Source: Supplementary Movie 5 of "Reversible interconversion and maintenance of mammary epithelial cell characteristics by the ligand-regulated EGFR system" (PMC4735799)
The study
The authors grow MCF10A, an immortalized human mammary epithelial cell line that needs EGF receptor signalling to proliferate, with either EGF (10 ng/mL; "E-cells") or amphiregulin, AREG (20 ng/mL, the same molarity; "A-cells"), and compare the two cultures.

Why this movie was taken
By file order it is probably the text's Movie 2c, one of four (2a-d) in an experiment on cell-cell contact and migration, in which an antibody that blocks the adhesion protein E-cadherin was used. Which ligand and antibody condition this file shows is not stated; it may be A-cells with a control antibody, but this is unsure. It is a single-panel, unstained, greyscale transmitted-light movie of living cells in a dish, with no fluorescent marker. The printed clock ("Passage of time") runs from 1 h 00 min to 36 h 40 min, with about 20 min between frames. No scale bar is visible.

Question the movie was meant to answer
How do the cells move, divide and make or lose contact with their neighbours over time in this condition?

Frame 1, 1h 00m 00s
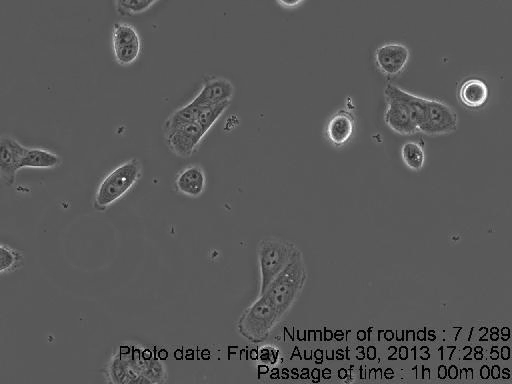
These MCF10A cells are mammary epithelial cells that depend on EGF receptor signalling to keep dividing. In other work, ligand-bound receptor drives ERK and PI3K signalling, which promotes cell-cycle entry and also actin-based protrusion and crawling. EGF tends to send the receptor to lysosomes, whereas AREG tends to let it recycle, so the two ligands can sustain different behaviour. Opposing that motility, E-cadherin on neighbouring cells binds across the contact and, through catenins, couples to actin, holding cells together as islands. The experiment asks how migration and division play out against this adhesion; which ligand and antibody this dish received is not certain.

At 1 h the culture is sparse, with mostly bare substrate, so cells have ample room to move. Several cells already sit in islands of about three or four, flattened and closely apposed, with nuclei and nucleoli visible, which suggests established contacts, although E-cadherin itself is not seen. Others are single, either spindle-shaped or compact and little spread. In the close-up, a three-cell-like island lies near four separate cells. The roundest, with a strong phase halo, is thick and barely spread; it could be entering mitosis or be weakly attached, and one frame cannot decide.

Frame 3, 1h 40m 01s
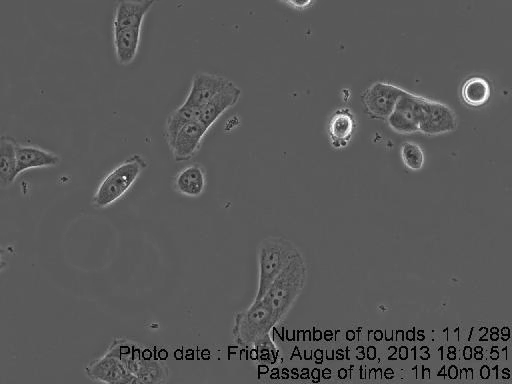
Cells are crawling into one another and staying joined, so islands grow here by capture rather than division. The single cell beside the three-cell island spread, met the island's corner with a ruffled edge by 1 h 20, then swung round to lie flush against its end by 1 h 40. Underneath, Rac- and Arp2/3-driven protrusion probably makes the first touch, and cadherin-catenin adhesion probably widens it. The smooth outer edge now running across old and new members may reflect actomyosin tension shared through the junctions, though neither is labelled.

The compact cell below the large three-cell island also flattens and appears to touch it, although the caption partly hides it. The four-cell island broadens at its free end. The isolated spindle-shaped cell, with two prominent nucleoli, stays single and pushes out a small ruffle at one tip, so it is protruding without yet travelling.

The roundest cell has neither divided nor spread after 40 min, so its state remains open. Another poorly spread cell develops knobby edges, perhaps blebs; death is possible but unproven.

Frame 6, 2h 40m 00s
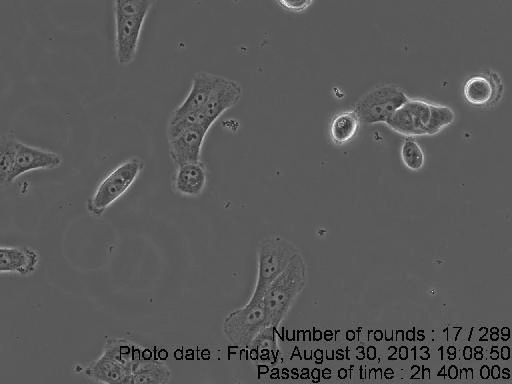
Free edges are advancing to bring more cells into contact, while cells already joined rearrange without separating. The four-cell island extends its narrow end onto the compact neighbour, touching by 2 h 20 and broadening by 2 h 40. In the close-up island, one end cell flattens into a broad lamella that reaches the formerly knobby cell, while its partners draw in and thicken. The smooth shared edge becomes notched at their junction, so any tension there is probably being redistributed; the cells stay joined. The oval cell alongside also appears to gain a narrow contact.

The spindle cell's ruffle shifts to its opposite end, probably as Rac-driven protrusion repolarizes, and another cell crawls into view ruffled-edge first.

The roundest cell grows a thin one-sided lamella, favouring late spreading over mitosis. The knobby cell is now smooth, weakening the death reading; its knobs may have been transient blebs or attached debris. No division is visible.

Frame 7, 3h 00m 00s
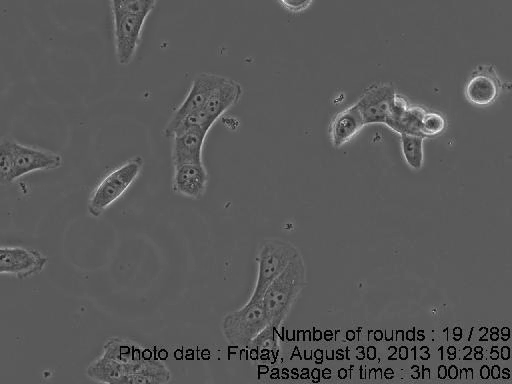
New contacts are maturing into broad junctions, but two or so older members of the close-up island are rounding up. The formerly knobby cell flattens against the lamella-bearing cell along a nearly straight boundary, and the oval cell below turns its narrow touch into a wide, flat interface. Its free end tapers, while smooth concave edges span neighbouring cells, consistent with growing cadherin-catenin adhesion coupled to actomyosin tension. The captured cell on the four-cell island likewise loses its halo and spreads to the island's full width.

Between these new contacts, the island's middle becomes lumpy and its far-end cell nearly spherical and bright. Contractility may be outpacing substrate adhesion, producing bulges or large blebs; mitotic rounding of the end cell is also possible. None detaches.

The roundest cell's lamella shifts around its perimeter while its body stays thick: protrusion is active, but spreading is stalled. Two hours without dividing further weakens mitosis for that cell. The newly entered cell keeps advancing, ruffled edge first.

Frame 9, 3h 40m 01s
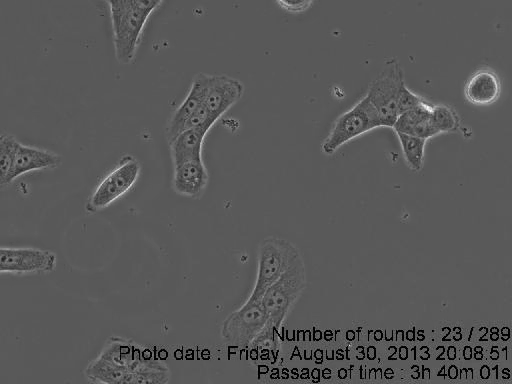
The close-up island recovers from its bout of rounding and comes under pull in several directions without breaking. Its spherical end cell respreads within 20 min as a single fan-shaped cell, and its lumpy neighbours flatten. About six cells match the original members plus those captured, so a transient contractile or blebbing episode now fits better than mitosis. A bright ridge remains beside the flattened middle, probably a thick or overlapping contact.

The lamella-bearing cell pushes a thin, ragged sheet outward while the formerly knobby cell stretches away with a ruffle at its free tip. Their shared boundaries hold, and the free edges between protruding cells become concave, suggesting that opposing traction is carried through junctions, probably by cadherin-linked actomyosin.

The roundest cell withdraws its lamella by 3 h 20 and stays thick and undivided, reversing the earlier lean toward late spreading; failed adhesion or decline is possible. The newly entered cell keeps crawling inward, while the other islands hold together with little change.

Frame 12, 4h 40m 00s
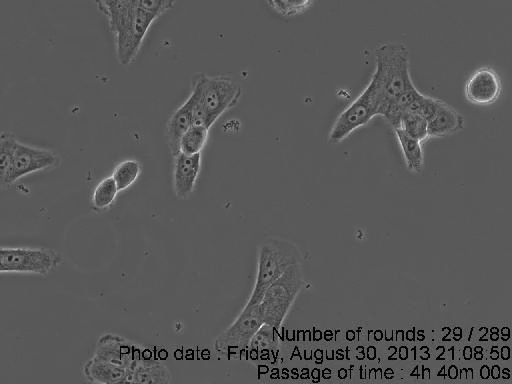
Division has begun in this culture: the isolated spindle-shaped cell goes from flat to two daughters within an hour. It rounds up by 4 h 00, is a bright sphere at 4 h 20 and has split by 4 h 40. Cortical actomyosin tension and osmotic swelling probably drive the rounding, before a contractile ring cleaves the cell. The daughters lie along the mother's former long axis, consistent with shape-guided spindle orientation.

In the captured-cell island, the second cell from the free end loses its visible nucleoli by 4 h 20 and rounds by 4 h 40, probably entering mitosis. It stays attached to both neighbours, so rounding need not break contacts. One large-island nucleus also loses distinct nucleoli, possibly in prophase.

The close-up island from before extends its lamella while its bright ridge flattens, but a middle cell thickens again. The roundest cell remains undivided, far longer than this mitosis took, making ordinary mitosis unlikely.

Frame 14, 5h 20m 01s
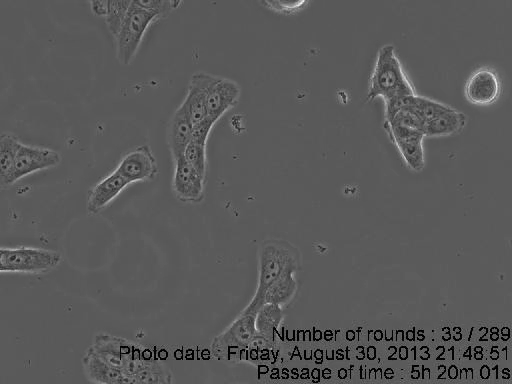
Two more cells divide without leaving their islands, so growth now comes from division as well as capture. In the captured-cell island, the rounded cell has cleaved by 5 h 00. Both daughters flatten between the old neighbours and the chain keeps its smooth outline, so junctions probably held through cytokinesis. The large-island cell that had lost its nucleoli fits the prophase reading: it draws in and thickens at 5 h 00, and by 5 h 20 two apparent daughters lie along the island's edge, with narrow clefts not yet closed.

The isolated daughters regain nucleoli by 5 h 00, as their nuclei re-form, and respread still joined. Ruffles at the outer pole of one suggest Rac-driven protrusion away from the division site.

In the six-cell island, the outstretched formerly knobby cell shortens and swings up against the lamella-bearing cell, whose sheet then collapses. Thin projections at its tip look like retraction fibres. Contraction is winning there, yet no contact clearly breaks. The roundest cell is unchanged.

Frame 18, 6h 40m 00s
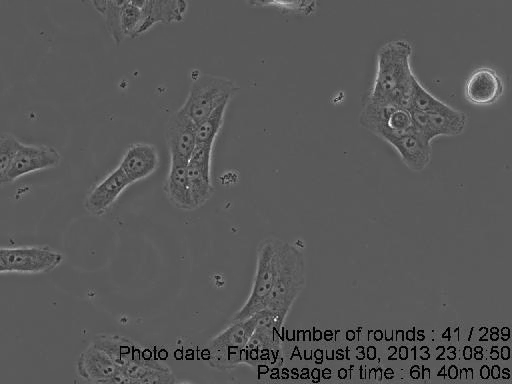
The close-up island closes its open notch and relaxes into a compact sheet, with protrusion regaining ground after the last contraction. The lamella-bearing cell broadens its free end and a thick neighbour moves in beneath it. Ragged tips on either side of the notch meet around 6 h 00 and the gap is gone by 6 h 20. Probably these new contacts mature through cadherin-catenin adhesion. By 6 h 40 a bright-rimmed sphere appears mid-island; mitotic rounding, a vacuole or a cell-in-cell structure could explain it.

In the large island, the daughters' clefts close by 5 h 40 and they flatten with nucleoli back, supporting the division reading. The captured-cell island slides into two side-by-side files, one cell moving down its edge, so junctions hold while partners shift. Bright dots between recently divided cells may be midbodies. In the island at the upper field edge, a cell rounds by 6 h 00 and looks two-lobed at 6 h 20, probably dividing. The isolated daughters stay joined; the roundest cell stays unspread.

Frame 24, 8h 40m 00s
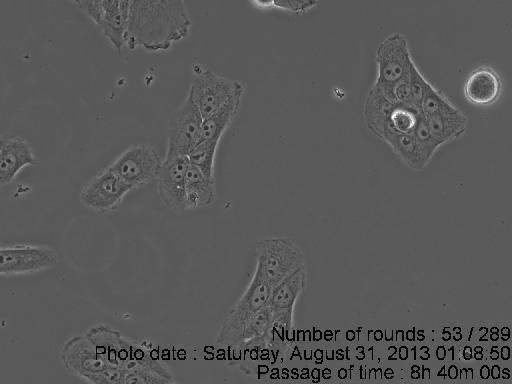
Division continues inside the islands while spreading brings separate groups together. The end cell of the large island draws in at 7 h 20 and is a bright sphere at 7 h 40. By 8 h 00 a bright cleft crosses that site, then it flattens, all still attached. This timing fits mitosis, though the caption hides one probable daughter.

The isolated daughters broaden together and appear to touch the captured-cell island by 8 h 40, probably before mature junctions form. A cell in that island picks up a drifting debris clump at 7 h 00 and keeps it; surface binding or phagocytosis would both fit.

The close-up island of earlier notes fills its concave margins into a compact diamond. Its central sphere persists for two hours and brightens, making mitosis unlikely; a vacuole, cell-in-cell structure or dying cell remains possible.

At the upper field edge, an island cell drives out a broad lamella with a ruffled rim, probably through Rac and Arp2/3. The roundest cell stays unspread.

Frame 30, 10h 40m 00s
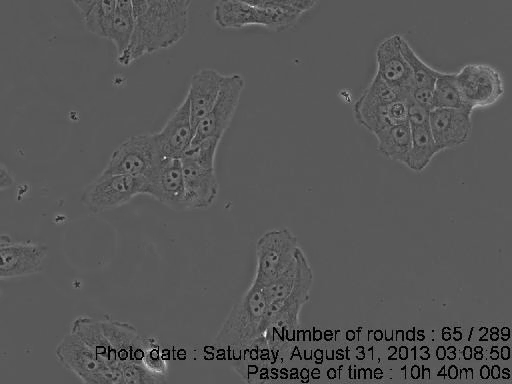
The roundest cell finally adheres and is joined to the island, so late spreading was right and the later suspicion of decline looks wrong. It puts out a lumpy protrusion by 9 h 00, withdraws it, tries again at 9 h 40 and meets the island's corner by 10 h 00. The corner cell also reaches toward it. Spreading then speeds up, and by 10 h 40 the contact is broad with a concave edge beside it, suggesting that neighbour adhesion helps anchor it.

The island's central sphere flattens out, losing its halo by 10 h 00, but a small ring with dark contents remains. A vacuole or engulfed cell still fits. Straight bright boundaries then appear between neighbours, perhaps junctions under tension or thickened cell edges.

The two daughters widen their touch on the captured-cell island into a shared interface by 9 h 40, completing that merger. A bright, rounded cell moves in from the lower edge against another island; mitosis or poor spreading could explain its shape. No division is clearly resolved here.

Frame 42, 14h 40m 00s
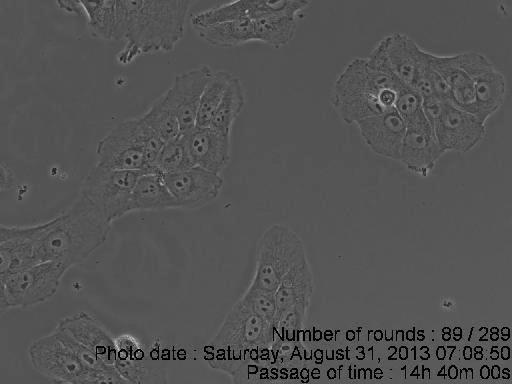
Division and outward spreading now work together, filling the islands and joining two of them. The captured-cell island divides three times in about two hours. An interior cell rounds behind bright, taut edges at 12 h 00 and is split at 12 h 20; an upper-edge cell, drawn into a spindle at 12 h 20, is split at 12 h 40; a far-end cell rounds at 13 h 40 and is split at 14 h 00. The island grows from about eight nuclei to eleven while staying intact, so junctions probably hold through cytokinesis. A brief rounding at 12 h 00 in the lower island is probably mitosis, though the caption obscures it.

At the left field edge, a cell is spherical at 11 h 20 and two flat nucleated cells occupy its site by 12 h 40, probably its daughters. One advances behind a broad lamella, probably Rac-driven, and meets the captured-cell island by 14 h 40.

The formerly roundest cell flattens into its island, and by 14 h 20 to 14 h 40 two nuclei lie on either side of a bright seam there, so it may have held two cells, or an overlap with a neighbour may be opening out. The ring persists, bright and compact, still fitting a vacuole or engulfed cell. The rounded cell near the lower edge stays round for four hours, favouring poor spreading over mitosis.

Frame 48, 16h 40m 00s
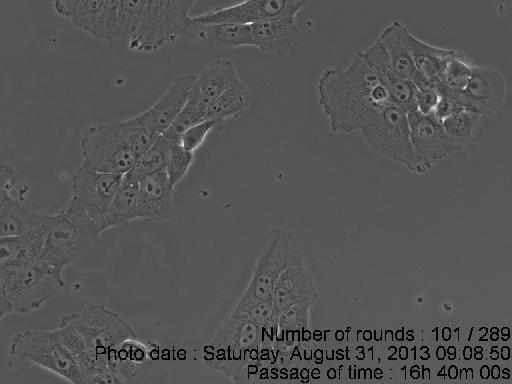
Division picks up across three islands late in this interval, while free-edge protrusion carries on. In the island with the ring, an edge cell draws in behind a taut bright border at 16 h 00 and is rounded and angular at 16 h 20. By 16 h 40 compact cells separated by bright clefts occupy the area, probably including its daughters. A neighbour bulges at 16 h 20 and another thickens by 16 h 40, but squeezing could explain either. In the captured-cell island, an edge cell retracts at 16 h 20, then two narrow cells lie there with a notch between them. A bright-edged cell in the lower-left island flattens within 20 min, though the caption prevents identifying daughters. Mitotic actomyosin tension probably indents these margins without breaking the islands.

Opposite its dividing cells, the ring-bearing island pushes a broad, ragged-edged lamella outward. The ring loses some halo but persists, still unresolved. At the upper field edge, two groups now appear to touch.

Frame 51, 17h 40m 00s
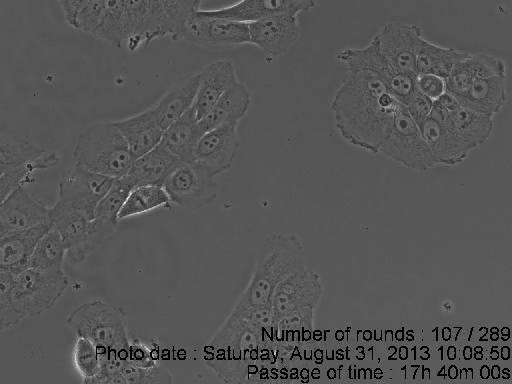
Mitosis is now staggered across the joined islands, and each dividing cell draws in and then gives its space back within about 20 to 40 min. The bridge cell between the captured-cell island and the left-edge group contracts behind taut edges at 17 h 00, with a dark central bar that is probably aligned chromosomes. By 17 h 20 clefts separate two probable daughters, and by 17 h 40 they are flattening while the bridge holds. Its junctions probably carry mitotic tension without failing. By then, similar bars mark a taut cell on the captured-cell island's lower edge and one in the lower-left island, whose long tip has retracted.

The earlier pair of narrow cells respreads with nucleoli visible, supporting division; one pushes a lamella into free space. In the ring-bearing island, the compact cells flatten by 17 h 00, then an interior cell rounds up by 17 h 40, perhaps entering mitosis. The island's broad lamella expands at 17 h 00 and partly withdraws by 17 h 20, leaving retraction-fibre-like edges. The ring persists.

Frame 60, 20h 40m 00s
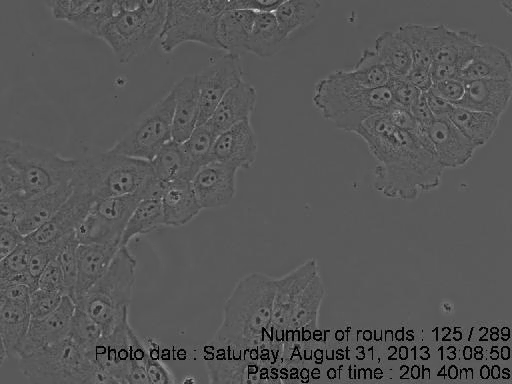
Free-edge spreading and division now join three groups into one sheet. The lower-left island and left-edge group push thin lamellae into the gap between them. They appear to meet by 18 h 40, and by 19 h 40 nucleated cells fill it. The remaining free margin becomes a smooth arc, consistent with actomyosin tension carried through new junctions.

The taut cell on the captured-cell island's lower edge has become two flat neighbours by 18 h 20, supporting the metaphase reading. A left-group cell with a similar dark bar tightens at 18 h 40 and flattens by 19 h 40, and another rounds with a bar at 20 h 00 and is changing shape by 20 h 20. At the upper edge, two flat neighbours round up together at 18 h 20, still linked by a thin, taut bridge. Each is split or splitting at 18 h 40, and four nuclei lie there by 19 h 20, so this is a pair of synchronous divisions, perhaps of sisters.

In the ring-bearing island, the rounded interior cell is replaced by two small nuclei by 18 h 20, so it divided. The lamella extends as a tongue, then frays. The ring has shrunk to a small dark body wedged between two nuclei with rod-shaped nucleoli, apparently in one large cell, and is no longer distinct by about 20 h. That fits slow digestion of an engulfed body better than an empty vacuole, though it is not proof.

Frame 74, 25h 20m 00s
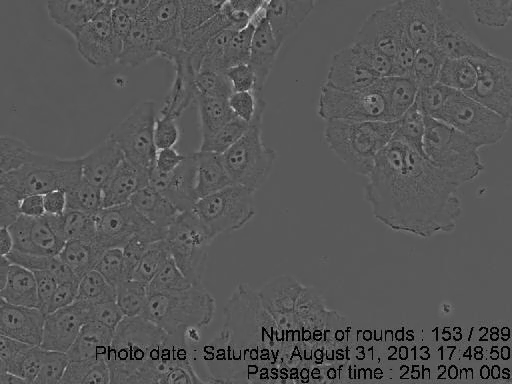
The enlarged sheet now connects with the upper group, and a burst of divisions strains that new bridge. The captured-cell island's upper end touches the group by about 21 h and broadens its contact by 22 h 20. On the bridge's free edge, a flat cell narrows to a spindle at 21 h 40 and splits lengthwise by 22 h. In the waist, two compact cells with dark bars and spiky, fibre-like edges are probably late-mitotic daughters at 22 h 20; that area is flat by 23 h.

At 24 h 40 a bridge cell is drawn in with a clear chromosome bar, and a slit opens beside it. By 25 h it has split, while two more bridge or sheet-side cells and one sheet cell carry bars; the sheet cell's nucleus was coarsely mottled 20 min earlier, as in prophase. By 25 h 20 the later cells are compact pairs. A neighbour across the slit is left joined by a thin cord, so cells part locally while the whole stays connected. Mitotic rounding probably opens the slit, helped by traction.

Ragged lamellae replace the lower concave arc by 23 h 40, then advance close to the lower island. The ring-bearing island flattens, its nuclei spacing out as its lamella grows. The large lamella belongs to a cell with two adjoining nuclei and no boundary visible between them, so it is probably binucleate.

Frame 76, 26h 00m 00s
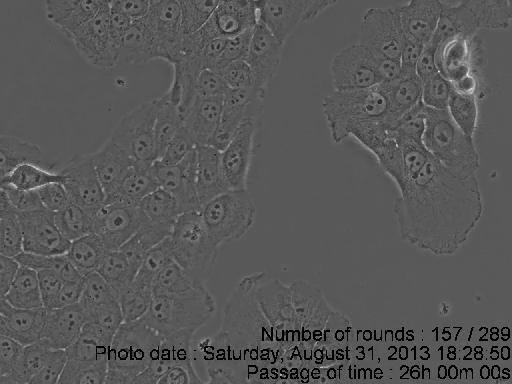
Division now reaches the margins of the ring-bearing island, while the main sheet repairs its bridge. One edge cell, whose nucleus was mottled and without nucleoli at 25 h 20, withdraws its lamella and is rounded by 25 h 40 with dark central material, probably condensed chromosomes. By 26 h 00 it is flat again behind a taut concave margin, with bright specks between two faint granular areas that are probably re-forming daughter nuclei. On the opposite edge, cells with visible nucleoli bulge outward, then become very thick with a small sphere attached; contraction with blebbing, overlap or a division could explain this. Their neighbour is drawn into a spindle and has lost its nucleoli, probably entering mitosis. The island stays connected, and its large lamella keeps advancing beside two adjoining nuclei, consistent with one binucleate cell.

In the sheet, the compact pairs flatten by 25 h 40 and nucleoli return, supporting recent division. The slit closes in the same 20 minutes, so that separation was brief and the daughters' spreading probably sealed it. A left-edge cell is drawn in at 26 h with two separate dark bars, consistent with anaphase.

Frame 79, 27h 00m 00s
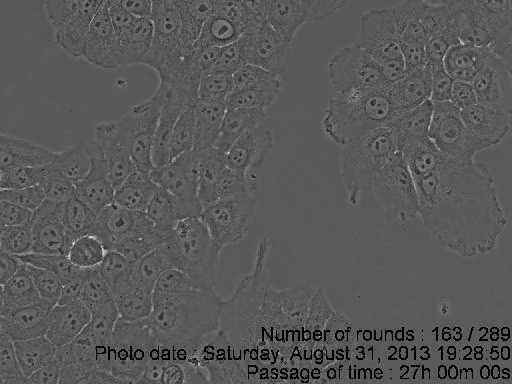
The cells that drew in at the edges of the ring-bearing island respread as daughters, so most of these contractions were mitoses. By 26 h 20 the cell behind the taut margin has become two cells with nucleoli, and the margin relaxes into a lamella. On the opposite edge, the spindle-shaped cell is two compact bodies joined at a bright seam at 26 h 20, two flat cells with mottled nuclei at 26 h 40, and nucleoli are back by 27 h. The very thick cell beside them flattens with nucleoli visible, making early death unlikely; three nuclei then lie about there instead of two, so it may have divided as well. The large lamella's front briefly caves in, then re-expands sideways, probably as Rac-driven protrusion regains ground over contraction.

The main sheet and lower island now join: their lamellae appear to meet by 26 h 20, and the contact persists beneath a sharp notch. A cell on the sheet's free edge is a taut spindle with a clear chromosome bar at 26 h 20, is split by a bright cleft at 26 h 40, and has given two nucleated cells by 27 h. The left-edge anaphase cell flattens within 20 min.

Inside the sheet, a flat cell loses distinct nucleoli and rounds by 26 h 40. By 27 h it is tighter with a dark central bar, probably a metaphase plate, while its neighbours remain attached.

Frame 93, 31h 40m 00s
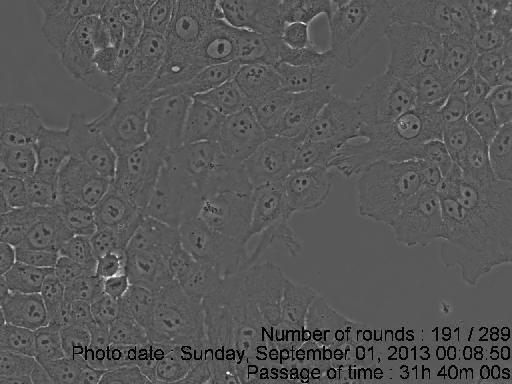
The ring-bearing island now joins the main sheet, so nearly all the visible groups form one connected epithelium around a remaining bare bay. Sheet cells advance into the gap while narrow, spiky projections reach back from the island. Their edges nearly meet at 31 h, and by 31 h 40 cells overlap there in long, streaked folds around a small slit. Contact has begun, but mature cadherin junctions may not yet have formed.

At 27 h 20 the rounded sheet cell has become two daughters, completing its mitosis. Two divisions side by side then reopen part of the contact with the lower island. One free-edge cell is drawn in at 27 h 20, is a round cell tethered to a compact partner at 27 h 40, and has given two nucleated cells by 28 h. Its neighbour, behind a taut straight border at 27 h 40, has split by 28 h. All have flattened and re-covered the gap by 28 h 40, after which the contact broadens.

The ring-bearing island divides at least twice before it joins: one cell has a chromosome bar at 28 h 20 and is split at 28 h 40, and another rounds at 29 h and is split at 29 h 20. In the sheet, a compact pair at 31 h is flat by 31 h 40, when another appears. Division is thus filling the interior as migration closes gaps.

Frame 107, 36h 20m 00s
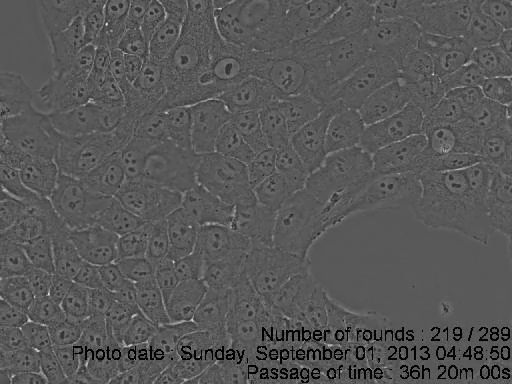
The groups now behave as one epithelium, with the island–sheet seam maturing under tension. The small slit at the seam closes, and by 36 h 20 the cells share a smooth concave arc around the bay, though dark streaks mark lingering folds or overlap. Junction-linked actomyosin probably carries this pull. The bay's inner corner fills, but the former island's lamella recedes, so closure is uneven.

The junction with the lower island fails locally: by 33 h 20 its edge recoils into dark, branched strands, and at 34 h a beaded thread spans the opening beside a rounded cell. By 34 h 40 spreading has largely covered the gap, so contact loss is again brief.

Division continues throughout. Cells with dark bars, probably metaphase plates, appear at 34 h in the interior and at the upper-left free edge; one interior cell is replaced by small neighbours by 34 h 40. Two cells close to the seam draw in at 35 h and are spiky or bleb-rimmed pairs at 35 h 20, flat by 35 h 40. Near the former island, a taut cell with a chromosome bar lies beside a fresh opening at 35 h 40, which has nearly closed by 36 h 20. In the lower left, cells pack into smaller polygons as proliferation outpaces available space.

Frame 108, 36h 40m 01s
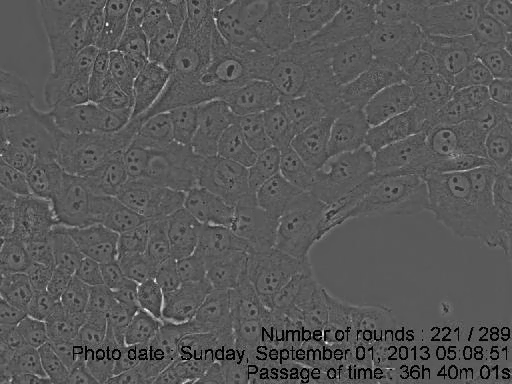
Rounding cells are pulling on the lower-left packed region while the sheet as a whole stays sealed. In 20 minutes one small polygonal cell there loses its distinct nucleoli, becomes granular and draws in behind thick, bright edges. This is probably mitotic entry, with cortical actomyosin thickening the cell and the nucleolus disassembling as chromosomes condense, but no metaphase bar or daughters are visible yet. Its neighbours keep their nucleoli and remain around it, so crowding has not visibly stopped cell-cycle entry.

Near the left edge, the boundary below a large flat cell thickens into a jagged ridge, and an adjoining cell turns coarsely mottled. Local contraction, overlapping margins or another early mitosis could explain this. In the crowded upper-left group, a cell also tightens behind long, bright borders.

The bay keeps its smooth arc and lingering seam folds, with little closure, so junctional tension probably balances protrusion there for now. E-cadherin is unlabelled, and the ligand and antibody remain unconfirmed.

